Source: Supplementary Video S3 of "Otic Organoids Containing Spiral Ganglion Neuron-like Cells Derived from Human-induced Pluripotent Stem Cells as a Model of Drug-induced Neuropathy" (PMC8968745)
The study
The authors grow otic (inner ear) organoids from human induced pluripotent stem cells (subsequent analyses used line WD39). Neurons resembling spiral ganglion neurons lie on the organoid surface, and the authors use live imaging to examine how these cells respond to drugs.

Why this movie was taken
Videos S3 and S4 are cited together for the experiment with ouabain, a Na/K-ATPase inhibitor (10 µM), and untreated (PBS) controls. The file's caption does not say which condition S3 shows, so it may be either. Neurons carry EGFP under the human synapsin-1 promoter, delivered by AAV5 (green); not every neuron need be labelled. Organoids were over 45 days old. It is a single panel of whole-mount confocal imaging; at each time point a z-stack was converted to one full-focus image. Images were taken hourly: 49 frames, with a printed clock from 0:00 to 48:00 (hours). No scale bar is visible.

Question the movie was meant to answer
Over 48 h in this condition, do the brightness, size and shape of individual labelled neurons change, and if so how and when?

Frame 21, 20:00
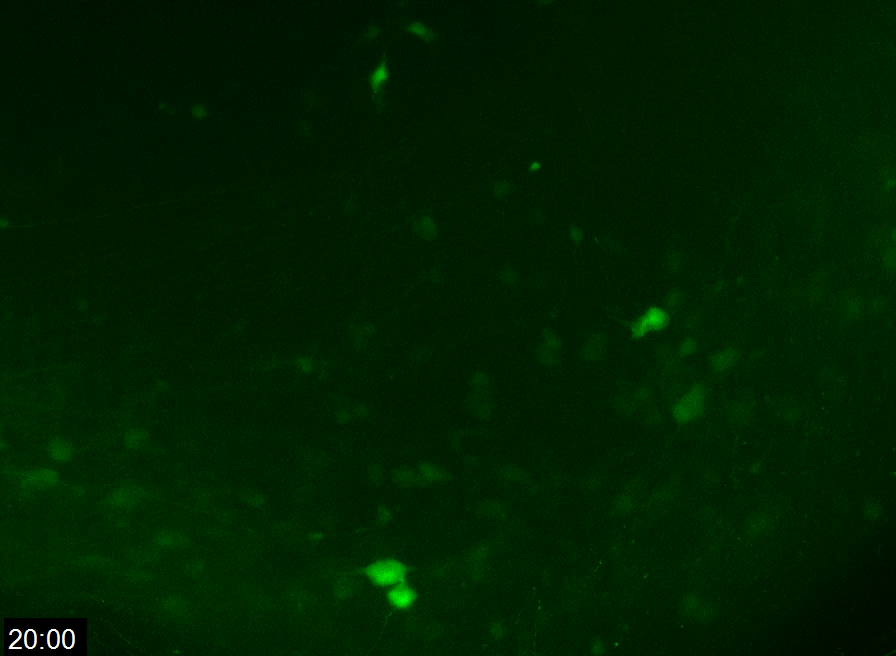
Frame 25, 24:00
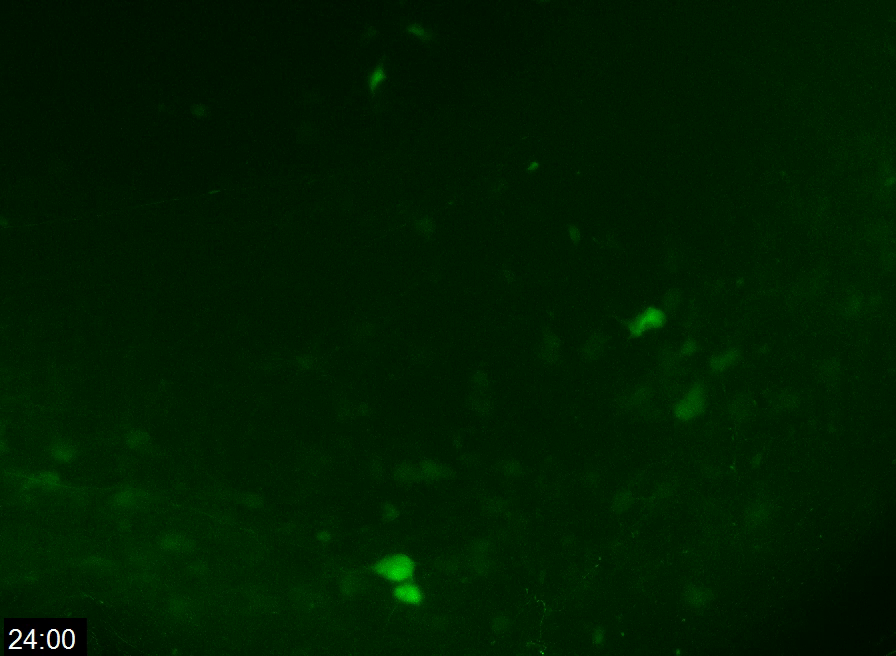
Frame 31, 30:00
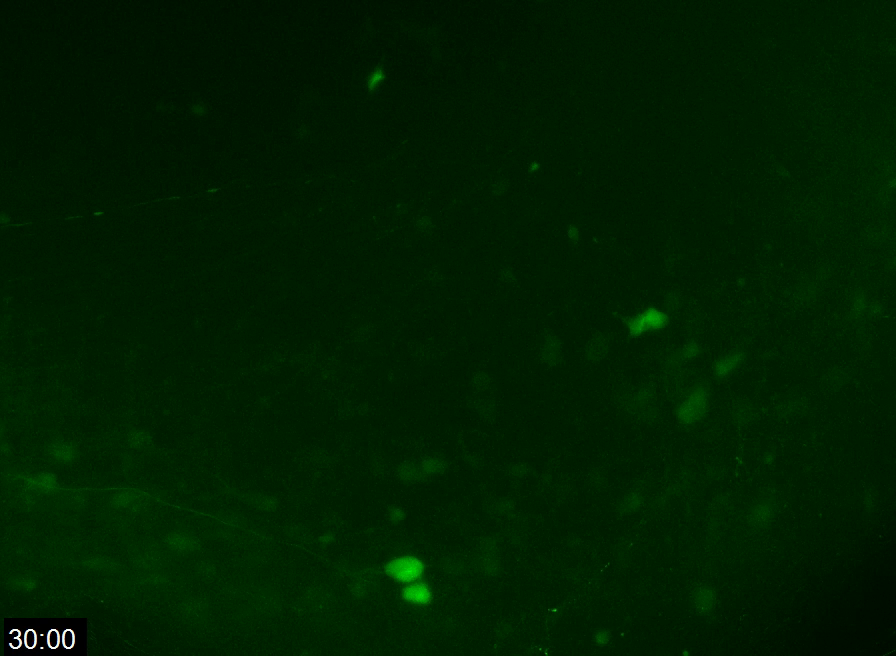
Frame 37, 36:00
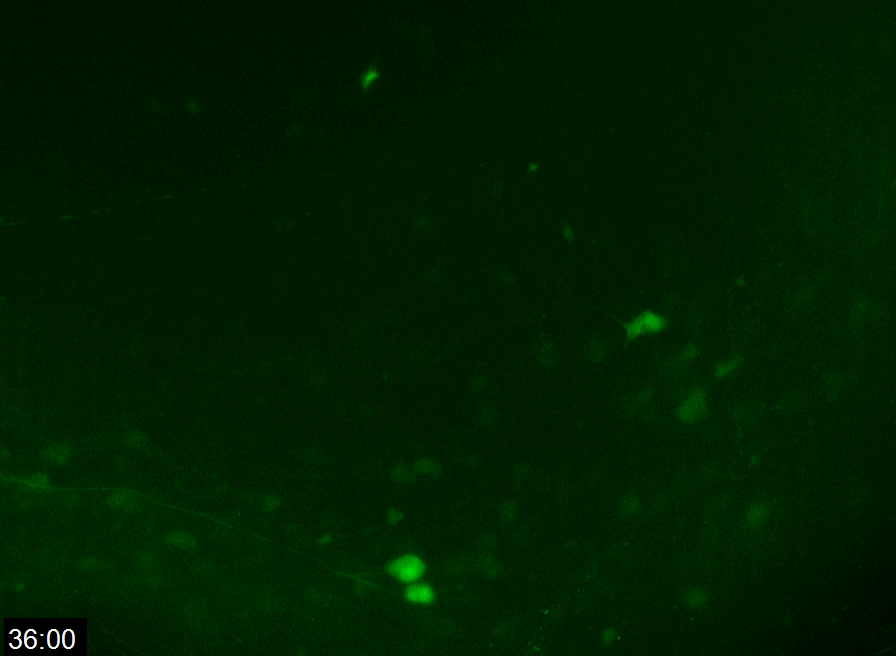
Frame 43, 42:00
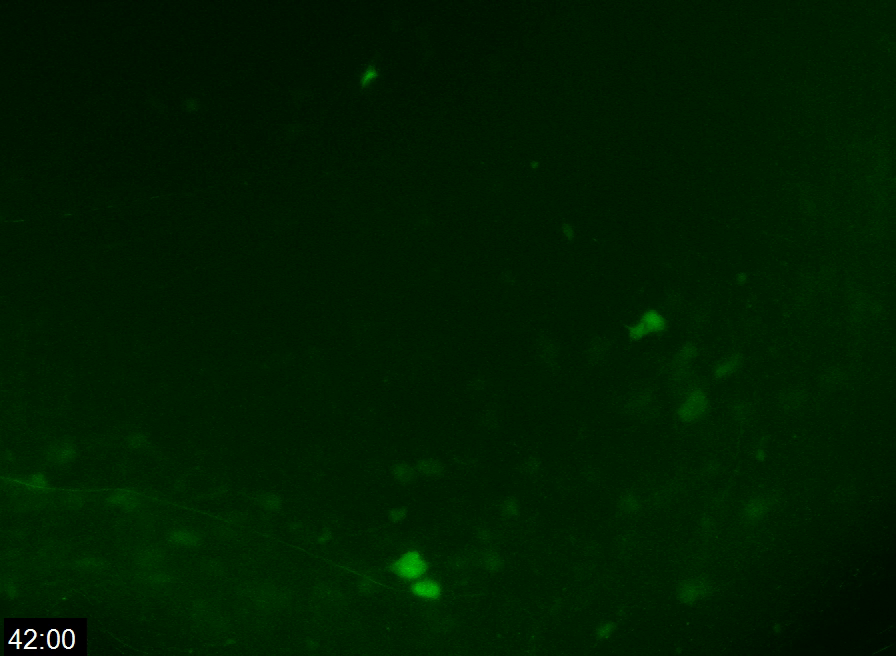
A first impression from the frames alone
The lower neuron changes from one short-lived early neurite to a nearly collinear two-pole arrangement. Seen: the early neurite weakens from 20:00 and is no longer traceable by 28:00. A different long thread becomes traceable to the cell by about 38:00-41:00, and a process emerges at the opposite pole from 40:00-41:00, strengthening to 45:00-47:00 on roughly the same course. The soma stretches along that axis. Inference: a switch of polarity axis toward the bipolar form expected of spiral ganglion-like neurons. The alternative is another cell's neurite passing beneath the soma and coming into focus. A live polarity switch over a day in an otic organoid neuron would be worth documenting.

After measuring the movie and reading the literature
Thread beside one neuron: polarity switch not shown
In one neuron of an untreated inner-ear organoid, an early process faded over about a day and thin threads later lined up on both sides of the cell body, but the movie has no depth and cannot show that they belong to that cell; a passing fibre from another cell fits better than a switch of shape, without being proven.

The deciding test cannot be run: the stacks were merged to full-focus images, so depth and continuity with the soma are lost. What follows concerns one cell in one movie. In three other movies, sampled by eye, I noticed no such event.

The field is the untreated control: Fig. S8A shows it, with the pair as Cells 1 and 2. Seen: a thick, tapering early neurite (45 grey levels near the soma at 3-5 h) thins by 16 h and is gone by eye by about 28-29 h. The soma lost only about 30% of its mean brightness, so bleaching alone is not enough; retraction and loss of focus remain untested.

Seen: a thread reaches the cell's left side by 36-37 h and a process on the right is clear at 42-47 h, above offset controls in 6 of 6 time points. The right piece is not new at 40 h: a faint segment exceeds the control level in 10 of 15 time points at 27-41 h, against 3 of 15 at 12-26 h.

Is it this cell's own? Four things speak against it. On the left, distant stretches are clear at 25-28 h, before the stretch beside the soma. The thread continues past another soma to the image edge. Close to the soma it is only 6-7 grey levels and does not thicken, unlike the early neurite. The soma's aspect ratio reached 1.4 by 24-26 h, before contact.

Other measurements go the other way. On the right, the stretch beside the soma is as early as the middle and the far end comes last, which outgrowth from this soma would also give. The faint right segment precedes contact on the left, so no single growth front explains both. The chord lies inside the soma outline. Glare may hide the near-soma stretch early. The meeting with the upper cell's process looks like an X in filtered means but a fork in some raw frames.

On balance, another cell's fibre passing over or under the lower cell is most likely (about 65%). Its growth, EGFP filling or refocusing cannot be told apart. A true polarity switch is left at about 10%, and thin processes the cell already had at about 15%.

The paper plots only brightness and area for these cells. The nearest opened result is the opposite-pole second neurite of hippocampal neurons (PMC3173449); neurite retraction is also known (PMC4566076, PMC13538037). The switch is not established, and interest is low.

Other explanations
1. Pre-existing thin bipolar process or processes of the lower cell coming into view (about 15%). For: faint right segment from about t27. Against: the thread runs past another soma to the field edge.

2. True polarity switch of the lower cell (about 10%). For: loss of the early neurite, later processes on both sides, proximal-first order on the right. Against: distal-first order on the left, no thickening at the soma, stretch before contact. No test showing continuity with the soma is possible.

3. The left thread belonged to, or was guided by, the UPPER cell's left process, which fades about t36-42 (about 5%). For: the fork-like meeting at t27-34. Against: filtered means show an X with a separate lower limb from about t25.

4. Compression or display artefact (under 5%). Against: both pieces persist over many frames.

Within the passing reading, growth versus focus is undecided. Growth: about 6 um/h if a front moved from x about 245 at t19 to 400 at t38-40 (inferred, and its start is by eye). Focus: x 60-240 rises almost together at t22-26, and one upper-left fibre, faint earlier, brightens about t26.

Bleaching of the early neurite: soma mean fell from 191 to 132 (about 30%) over 48 h, too little to erase the neurite, but retraction and focus remain untested.

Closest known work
Nearest opened: PMC3173449 (passages): hippocampal neurons in culture form a second neurite opposite the first. Same: opposite-pole arrangement. Differs: new neurons, no loss of an earlier off-axis neurite. What would be left as new is the loss-then-new-axis sequence in an organoid neuron, which this movie does not establish.
PMC4566076 (opened, passages): live retraction of mouse SGN processes from the outer hair cell region; endings, not a change of soma polarity.
PMC13538037 (opened, passages): extension and retraction of neurites in cortical neurons before axon choice.
PMC12866767 (opened, passages): human otic neuronal spheroids, bipolar neurons, 60 h live imaging; no polarity switch in the passages seen.
PMC8968745 (source, opened): same cell in Fig. S8A, event not described.
PMC7672226, PMC12775872, PMC10212712, PMC13127150: search openings only, not tested.

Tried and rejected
Whole-path ridge kymograph: dominated by dim somata and the pair; kept only for the near-simultaneous rise of x 60-240. Replaced by short soma-stabilised segments with offset nulls; the nulls come from the right side only, so the left scores lack their own null, and the left segments at x 340-383 are contaminated by the upper cell's process. Field-wide thin-object count: too noisy and raised by the thread itself; not used. A single left-to-right growth front: not supported, given the faint right segment and the x 60-240 rise. Fibre widths: resolution-limited, not used. Template tracking: loose; the pair shifts about 50 px right, which could itself change what overlaps. The S5 fibre: one bright fibre is seen at 9-10 h and not at 0-1 h, showing that a fibre can come into view, but not that it passes a soma; S5 as control is inferred from its likeness to Fig. S9A.

